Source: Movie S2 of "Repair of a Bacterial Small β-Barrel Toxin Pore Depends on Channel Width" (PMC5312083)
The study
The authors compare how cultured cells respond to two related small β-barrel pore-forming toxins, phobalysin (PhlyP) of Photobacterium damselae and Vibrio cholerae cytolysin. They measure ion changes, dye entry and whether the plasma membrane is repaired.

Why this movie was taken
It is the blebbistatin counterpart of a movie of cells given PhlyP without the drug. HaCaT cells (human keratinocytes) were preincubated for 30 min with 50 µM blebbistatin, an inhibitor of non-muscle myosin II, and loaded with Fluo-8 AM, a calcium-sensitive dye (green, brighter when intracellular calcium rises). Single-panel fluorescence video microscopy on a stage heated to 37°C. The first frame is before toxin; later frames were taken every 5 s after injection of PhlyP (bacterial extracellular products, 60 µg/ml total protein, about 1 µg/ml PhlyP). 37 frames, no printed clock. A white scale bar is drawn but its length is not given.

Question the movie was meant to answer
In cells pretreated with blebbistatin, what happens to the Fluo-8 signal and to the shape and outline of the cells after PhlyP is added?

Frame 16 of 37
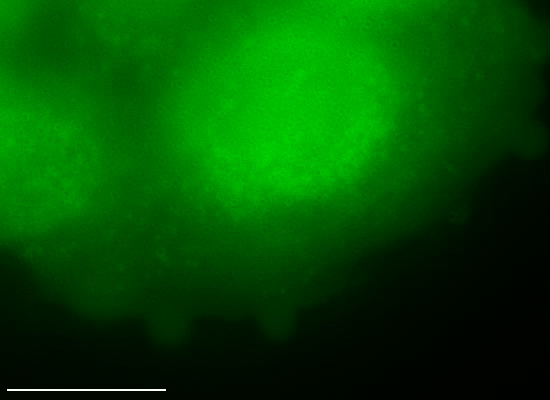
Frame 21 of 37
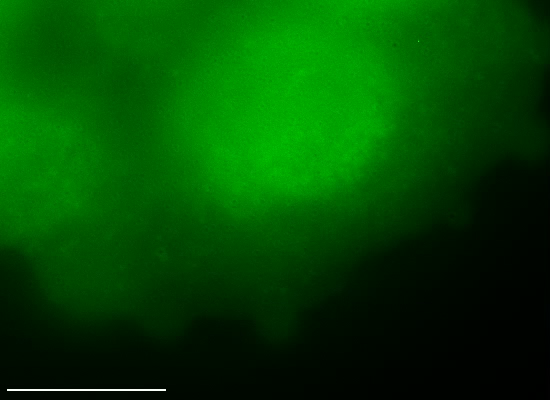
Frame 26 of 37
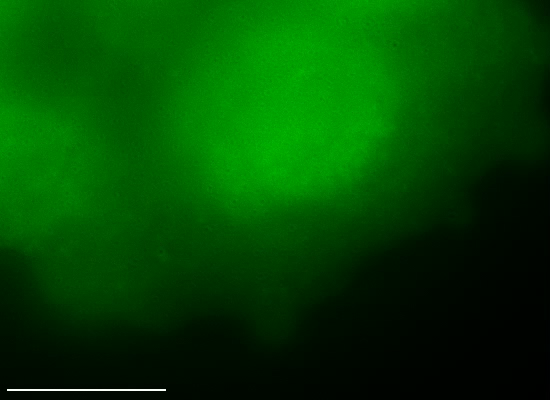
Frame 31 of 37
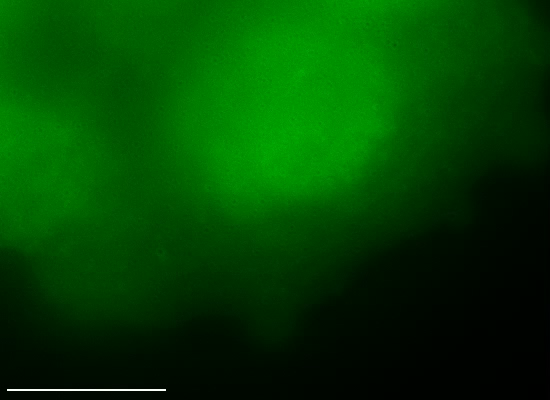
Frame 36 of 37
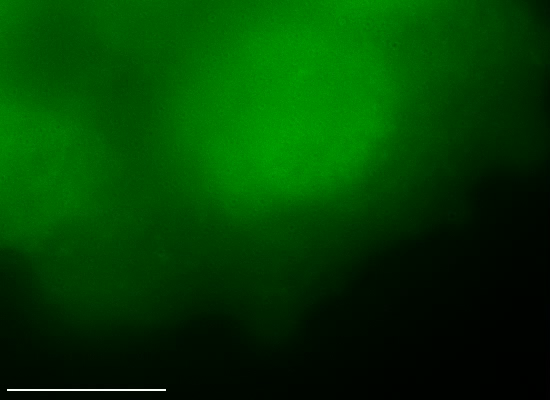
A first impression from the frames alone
Blebs form and persist despite 50 µM blebbistatin, with no visible Fluo-8 rise before them. Seen: rounded dye-filled bulges leave the free margin from frames 12-13, and most stand to the end. The Fluo-8 signal in the cell bodies declines throughout, with no flash or wave. Known: myosin II contraction normally helps drive blebbing, and without the drug Fluo-8 rose before blebs in the companion movie. Inference: ion and water entry through the pores may inflate the membrane where the cortex is weak, without strong contraction or a large cytosolic calcium rise. Residual myosin activity after blue-light damage to the drug, or a calcium rise masked by bleaching and defocus, are live alternatives. Other components of the crude bacterial preparation could also act.

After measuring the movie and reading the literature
Toxin-treated skin cells still bulge despite myosin blocker
In one film of skin cells given a drug meant to block the myosin motor, five rounded bulges appeared about a minute after a bacterial pore-forming toxin was added, without the large calcium-dye rise seen in the drug-free film, but the film lacks the controls needed to say what drove them.

Myosin II contraction is usually credited with pressurising cells so that the membrane blebs. This movie shows keratinocytes pretreated with blebbistatin and then given PhlyP. Do blebs still form, and without a calcium signal? The cause cannot be tested here: there is one movie, no drug-plus-light control, no osmotic test and no proof that myosin stayed blocked.

The blebs are real. Five bulges are visible, four of them appearing at frames 12-13, roughly a minute after toxin. With a measure that avoids compression blocks, two of the three lower bulges move outward by 14-16 pixels while control columns at x=215 and x=315 move about 1.5 or less; the third does not pass, because the margin beside it wanders more than it does. Persistence is weaker than first written. One bulge is shown by measurement to last to frame 37; two are visible but blurred, one is swallowed by a broad swelling, and one fades back to the margin. None is seen to detach. Two measurements speak against a simple reading: the margin was already convex near three sites before blebbing, and the side bulge's final contrast does not exceed its starting value.

The calcium claim is narrowed. The signal is flat or slightly raised over frames 3-7, then falls; decay correction gives +4-7%, close to what flicker and defocus could make. The drug-free companion rises about 40% by frame 7, and that rise added to this trace would have been plain. So no companion-sized rise occurs after frame 3. A focus jump at frames 2-3 destroys the baseline, and an early rise or a near-saturated dye could hide the rest. The companion is not matched: purified toxin at 100 ng/ml against crude products with about 1 µg/ml.

The favoured account, an inference at about 0.4, is that pores form (K+ loss is similar with the drug) and water and ions inflate the membrane where the cortex is weak. In the nearest paper opened, sorbitol sharply reduces blebbing by other pore formers. Restored myosin, phototoxicity of the light-sensitive drug and the crude preparation remain open.

The authors write that blebbistatin stalled the formation of free vesicles, citing this movie, which implies attached blebs. Figures 2, 4, S1 and S2 add no bleb imaging with the drug. This is a modest, partly reported case of a known kind. The deciding test is a photostable inhibitor with a ratiometric indicator, with and without osmotic protectant, using one toxin preparation.

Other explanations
1. Residual or light-restored myosin II activity (about 0.2). For: blebbistatin is photoconverted below 500 nm and poorly soluble above about 10 µM; the movie uses a green dye at nominal 50 µM drug; bleb B's edge returns to the old margin. Against: blebs follow only about 12 exposures, but the light dose is unknown.
2. Drug-plus-light phototoxic blebbing (about 0.15). For: photoconversion yields reactive oxygen and severe cell damage. Against: drug-free S1 blebs too. Control not filmed.
3. Other factors in the crude preparation, or its roughly tenfold higher nominal PhlyP dose (about 0.2). For: extracellular products with about 1 µg/ml PhlyP, against purified 100 ng/ml in S1. Against: purified toxin suffices without drug.
4. Defocus making the bulges (about 0.05). Against: B and C edges move 14-16 pixels while controls at x=215 and 315 move about 1.5 or less. For: control x=120 wanders 12 pixels, so defocus or swelling is strong near A, and it may explain the loss of B.
5. Calcium rise masked by bleaching, defocus, drug fluorescence or near-saturated dye: a rival to "no rise" only (about 0.65, inference).

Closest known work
Nearest paper opened: PMC6586354. ShlA-family pore formers bleb corneal epithelial cells and sorbitol reduces it from 89% to 10%. Same: pore-driven blebs in epithelial cells, osmosis-sensitive there. Differs: no blebbistatin text found. Left as new: only that 5 bulges in one film form with nominal blebbistatin after PhlyP, which the source's own Movie S2 already displays.
PMC6669444 (opened): perfringolysin O blebs HeLa cells; blebbistatin reduces cortical actomyosin structures without significantly changing dye entry; bleb formation under the drug not reported in the passages read.
PMC6420883 (opened): review; blebs need calcium-dependent contraction, but toxin blebs may come from membrane properties.
PMC4886532 (opened): blebbistatin photolability, fluorescence, phototoxicity, poor solubility.
PMC5930308 (opened): ExoS bleb niches are acted upon by osmotic forces. It cites Jolly et al. 2015, PMC4358002 (tried, not available), whose title states bleb-niche formation independent of actinomyosin contraction. Closest by title, but not read.
PMC8293990 (opened): osmotic swelling and blebbing in pyroptotic astrocytes (abstract); no match for blebbistatin or myosin.

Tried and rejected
Fixed-intensity outline (level 12): followed blur, not the edge. Steepest-edge tip positions: dropped, because many fell at regular 8- or 16-pixel steps (320, 336, 344, 352), which suggests compression blocks; replaced by a half-level edge on smoothed frames. Line-profile peaks along the margin: uninformative, peaks near B, C and D already there before blebbing. Box ratios for D at the end and for E: do not by themselves show persistence or growth. Fluo-8 relative to frame 1: spoiled by the focus jump, frame 3 used. Rising bleach-corrected signal after frame 20: rejected, the decay was fitted to those frames. Bleb size in micrometres and S1-S2 rate comparison: not valid (scale length unknown, different dose and preparation). Ten literature searches, limited to titles and abstracts, found no other PhlyP-blebbistatin bleb study.

